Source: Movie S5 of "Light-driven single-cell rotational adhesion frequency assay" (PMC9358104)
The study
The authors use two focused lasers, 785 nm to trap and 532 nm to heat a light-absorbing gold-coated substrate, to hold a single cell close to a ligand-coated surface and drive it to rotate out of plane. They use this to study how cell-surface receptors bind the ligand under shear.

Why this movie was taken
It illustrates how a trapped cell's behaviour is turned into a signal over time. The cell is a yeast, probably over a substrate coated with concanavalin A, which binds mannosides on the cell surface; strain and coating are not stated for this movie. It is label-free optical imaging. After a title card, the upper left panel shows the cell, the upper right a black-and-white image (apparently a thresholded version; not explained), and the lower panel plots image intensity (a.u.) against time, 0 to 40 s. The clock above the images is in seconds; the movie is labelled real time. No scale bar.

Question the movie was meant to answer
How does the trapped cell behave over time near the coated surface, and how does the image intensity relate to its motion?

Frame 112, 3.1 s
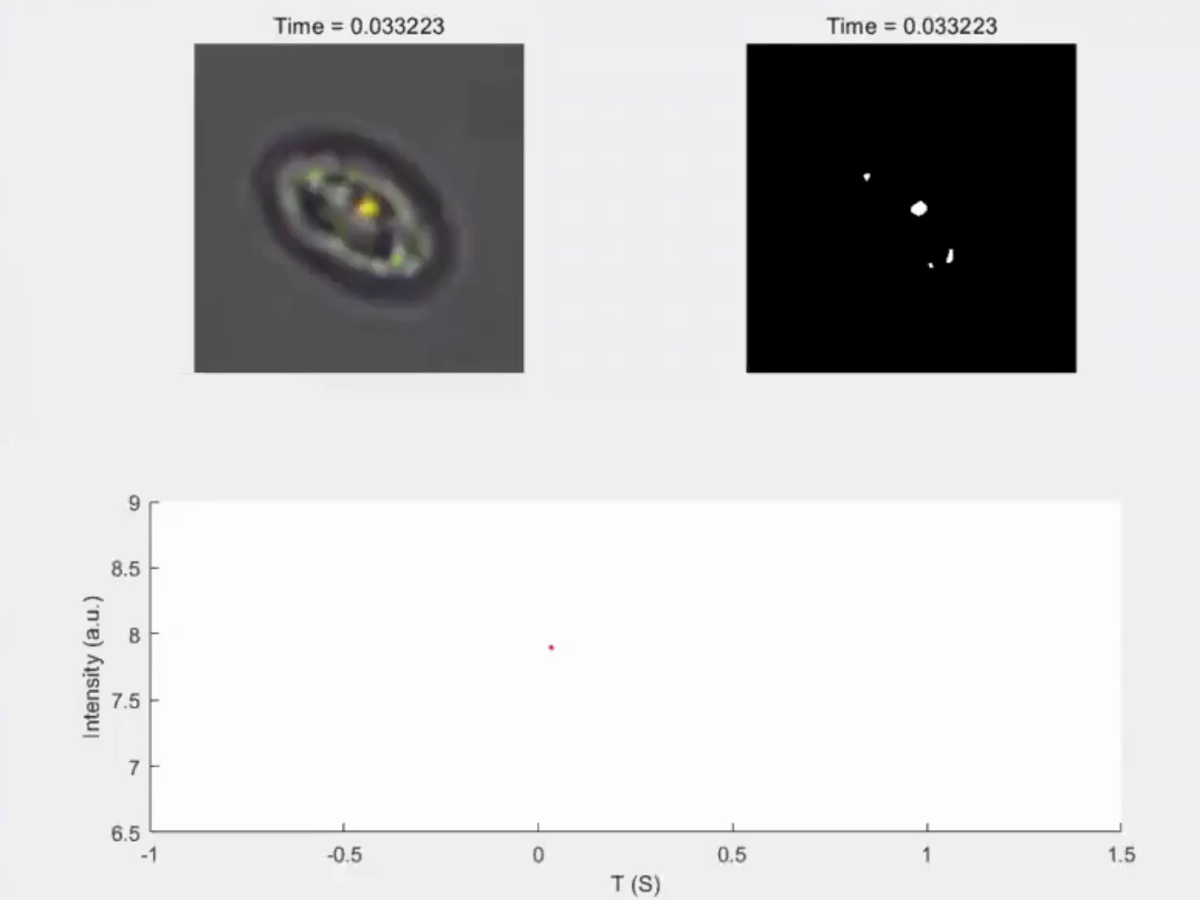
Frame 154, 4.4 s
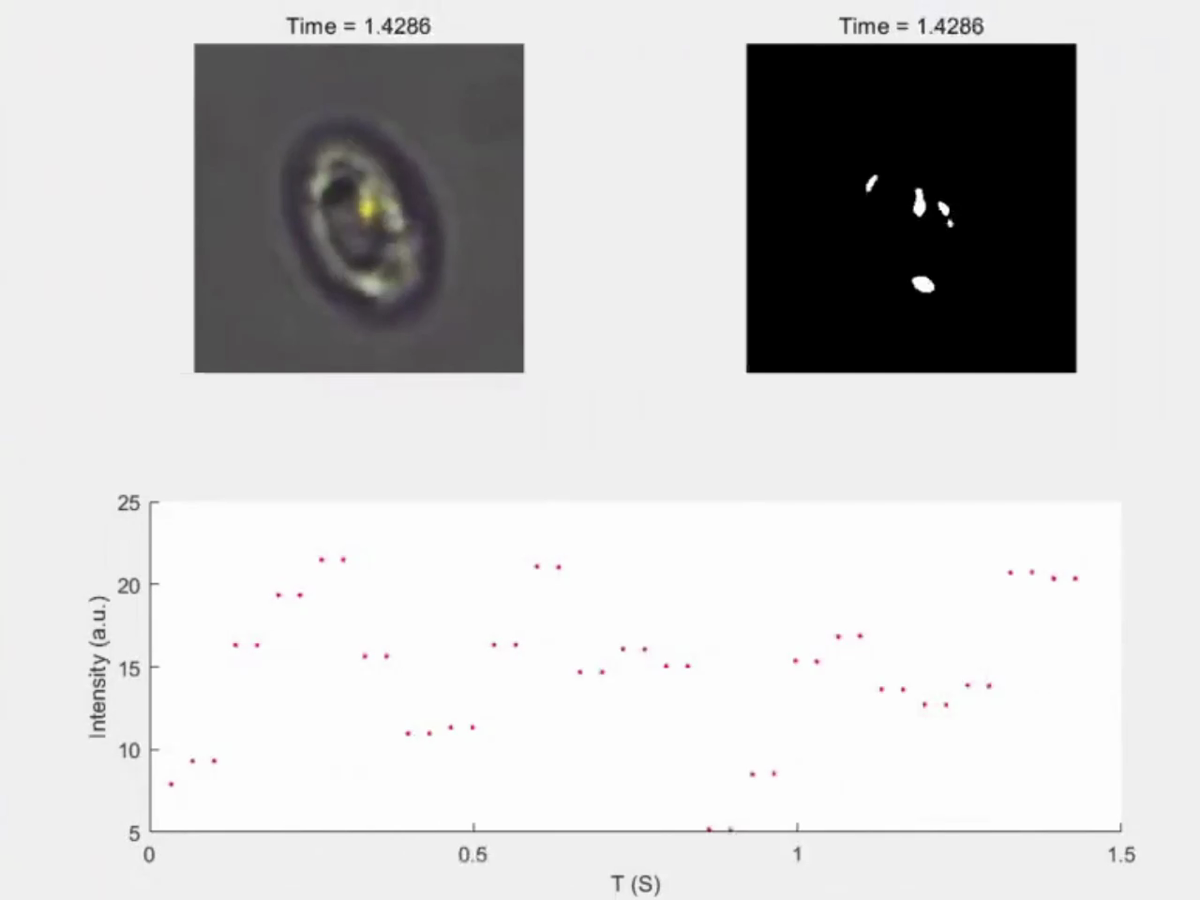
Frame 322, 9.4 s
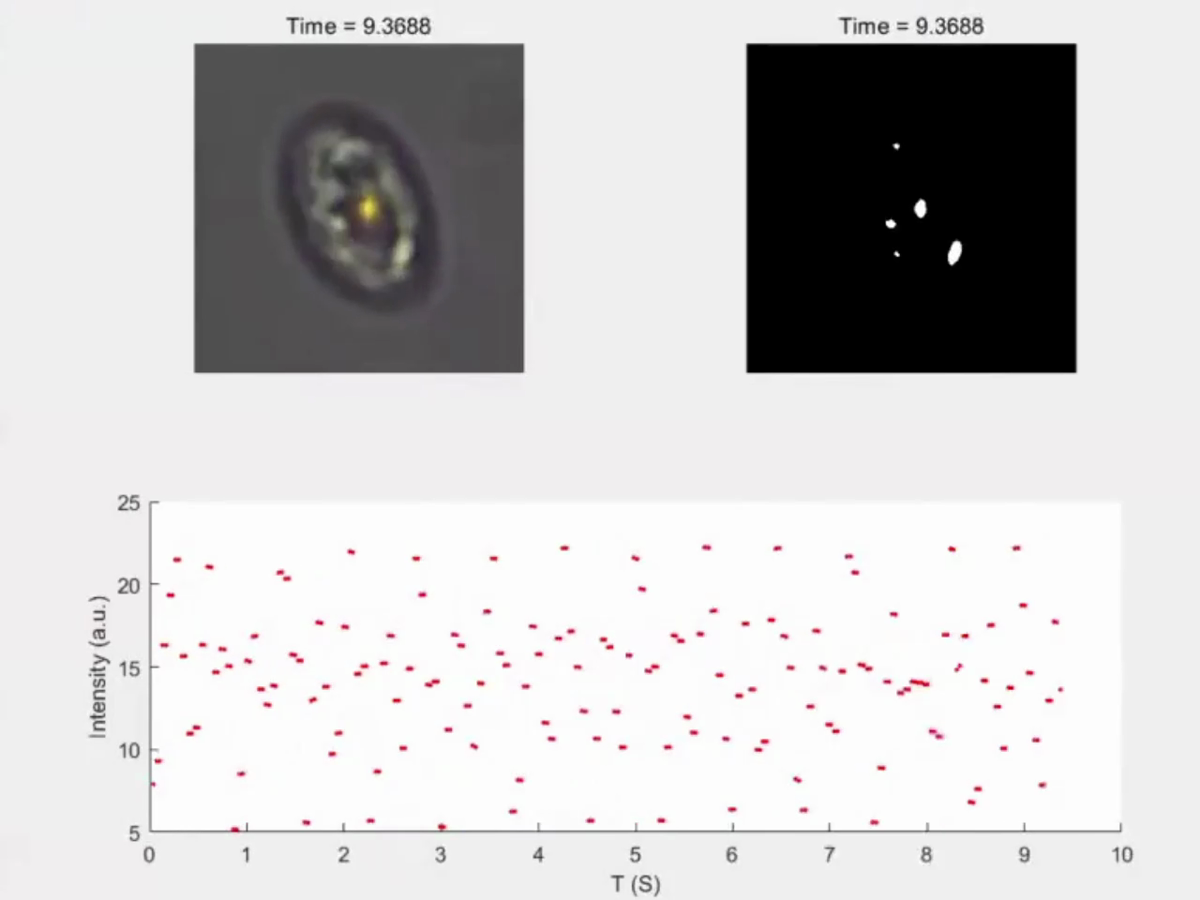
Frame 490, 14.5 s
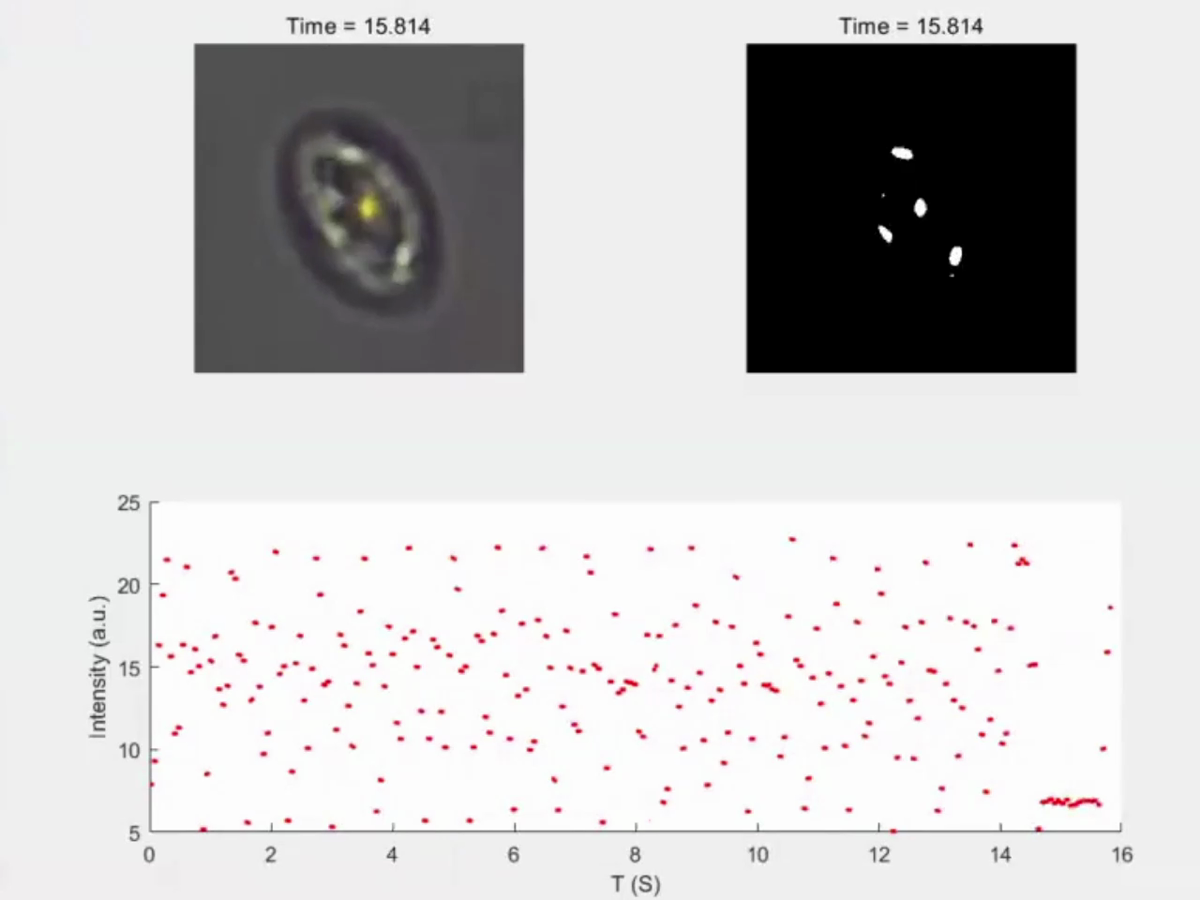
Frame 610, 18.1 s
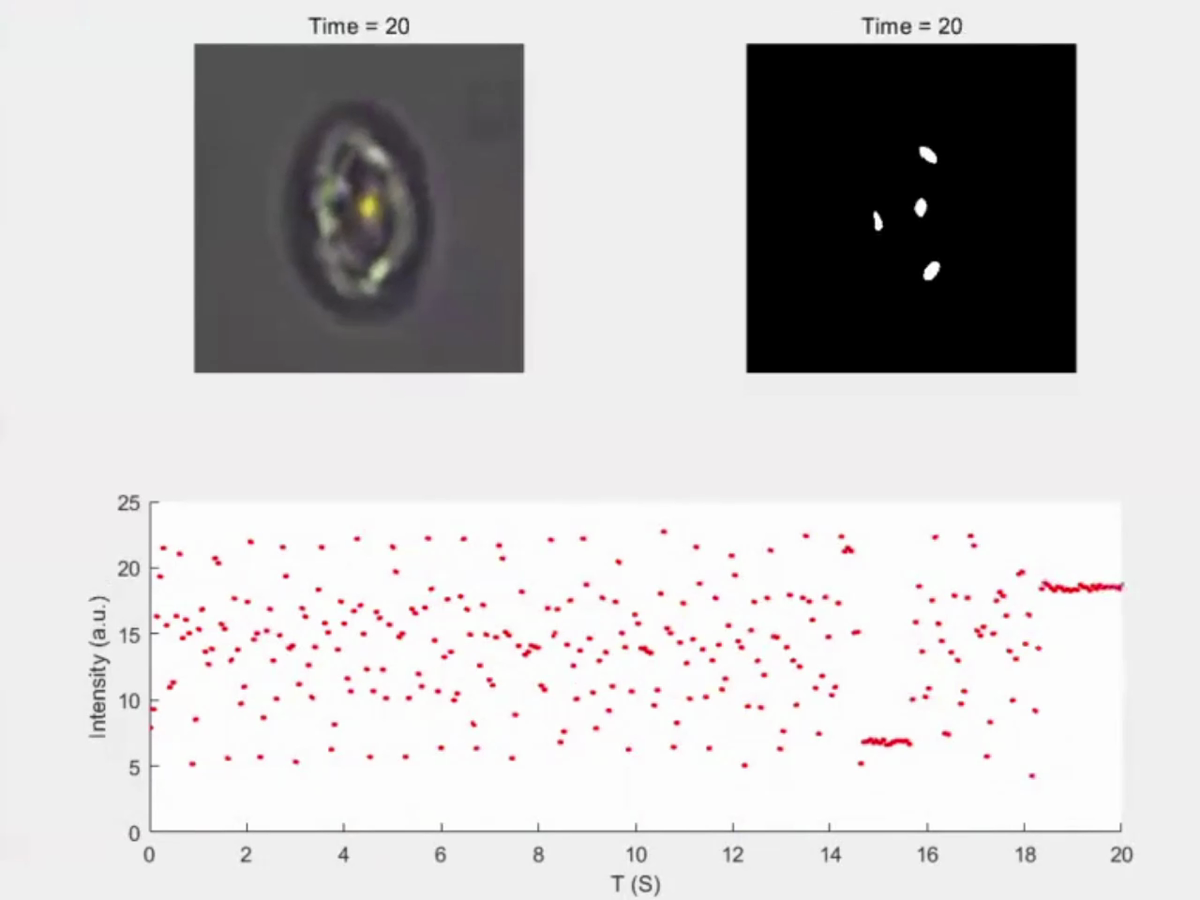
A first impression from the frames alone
Catching becomes more frequent as well as holds becoming longer. The frames and trace show successive rolling bouts of about 7.7, 2.1, 4.4, 2.8, 1.9 and 1.2 s, separated by holds of about 0.3, 0.2, 0.9, 6, 4.5 and at least 7.9 s. Early on the wall passes the surface many times for each catch (about 19 turns with only two brief pauses), whereas late bouts end after roughly two turns. Longer holds alone would suggest slower release. Shorter bouts as well suggest that capture became more likely, so the contact itself may have changed (closer wall, material transferred between wall and coating, lectin exposed by local heating or repeated rubbing). Six events in one cell could still be chance, and loss of drive could mimic this.

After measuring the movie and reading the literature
Rolling yeast holds longer; more catching unproven
In one laser-driven rolling yeast cell six holds lengthen while the rolling spells between them shorten, but the shortening is no more than a constant chance of sticking could give, and the cell also moved to a new resting position.

First, what is missing: the claim that capture became more likely needs many cells with height and position logged. It cannot be tested from this movie.

A yeast cell held beside a heated spot rolls over a lectin-coated surface and now and then sticks. The reader's numbers hold up in this one cell. Following roll angle, six bouts lasted 7.5, 2.1, 4.3, 2.6, 1.8 and 1.1 s, and six holds 0.3, 0.3, 1.0, 6.3, 4.6 and at least 8.0 s. The early pauses are true standstills. Failing drive is unlikely: the cell rolled at about 1.3-1.45 turns per second early and 1.3 late.

Was it caught more often? Bouts fall in rank order (one-sided p=0.03), a trend picked after being seen. Constant chance per turn gives such a slope about 30% of the time, and over half the time without the first bout. Arrests went from 3 in 18.6 turns to 3 in 6.95 (p=0.21). Hold lengthening is firmer in this cell (p=0.01-0.02, six events).

Something about the contact did change. In the 6.3 s hold the cell swung 75 degrees in plane about a nearly fixed point; afterwards it rolled on another side of the laser with its axis turned. A different geometry could itself alter catching. Whether the pivot is a tether or the trap is untested.

The two early pauses resemble two of the long holds (image match 0.82 and 0.79), but those two holds differ from each other (0.45), and two other holds are on different sides. Neighbouring sides recur; one ageing patch is not shown.

Other cells give mixed evidence. In Movie S6 the sticky side passed freely twice, then was caught on three of three checked turns (p=0.10); a fourth rests on the label. That cell was drifting meanwhile. Bouts also shorten in Fig. 5d (11 bouts, p=0.29). In neither did holds lengthen. Movie S4 never arrested, and S3 is the same recording.

The paper plots this trace in Fig. 3b and describes rolling that prolongs bonds and ends in adhesion, without analysing capture frequency. Its pooled ConA lifetimes (koff 3.2 per s) do not accommodate 4-8 s holds, a question for the authors. Rolling leukocytes with adhesive patches repeating each turn are known.

Verdict: observation confirmed in one cell; longer holds and the trace are already in the paper; higher capture probability is unproven, though all three cells lean that way. Fitting bouts and holds separately in the authors' 40-cell data would settle it.

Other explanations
1. Capture truly became more likely (closer wall, transferred material, exposed lectin): about 0.25. For: three cells lean that way (Movie S5, S6, Fig. 5d). Against: no single test is significant; height is not measured; the S5 cell changed position and the S6 cell drifted in the trap during its two free passes. No mechanism was tested.
2. Different sticky patches presented later: about 0.1. Against: the two early 0.3 s pauses look like later long holds when images are compared directly (0.82 with the 6.3 s hold, 0.79 with the >=8 s hold). For: those two long holds match each other only 0.45, consistent with a roll difference of about 60 degrees; the 1.0 s and 4.6 s holds are on other sides (<=0.32 with everything else). Five of seven onsets fall within 72 degrees, p=0.10. So neighbouring sides recur, not one proven patch.
3. Loss of drive: under 0.05. Rolling speed is equal before and after the holds and speed scales with laser power in Fig. 2e. Power during a hold is not recorded. Across the paper's cells, mannose block removed most arrests.
4. Display or repeated-frame artefact: under 0.02. Same events in S3 and Fig. 3b.

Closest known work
PMC9358104 (source, opened): same trace, rolling that ends in permanent adhesion. Left over: per-turn capture counts, the speed check, roll phase of each arrest and the mid-movie change of position.
PMC5349612 (opened at passages): HL-60 cells rolling on P-selectin, roll angle tracked, dwell patterns repeating each turn from adhesive patches. Same: label-free dwell per cell side. Differs: flow-driven leukocytes; the passages read describe a repeating pattern, not a rise with time.
PMC7013535 (abstract opening only): catch-bond rolling model; the source paper calls its ConA bonds slip bonds. Searches for adhesion memory returned no direct test; absence from these searches is weak evidence.

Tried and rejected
Loss of drive (equal speed). Early pauses as plotting coincidence (image still). S3 as a repeat (same recording). S6 'four of four' as fully verified: the fourth catch is label only. One fixed sticky patch: late holds differ by about 60 degrees and two holds are on other sides. The rank p=0.03 as sufficient: trend chosen after seeing it, and a constant rate fits. Hold lengthening as general: contradicted by S6 and Fig. 5d. Outline size and sharpness were plotted but cannot give height.

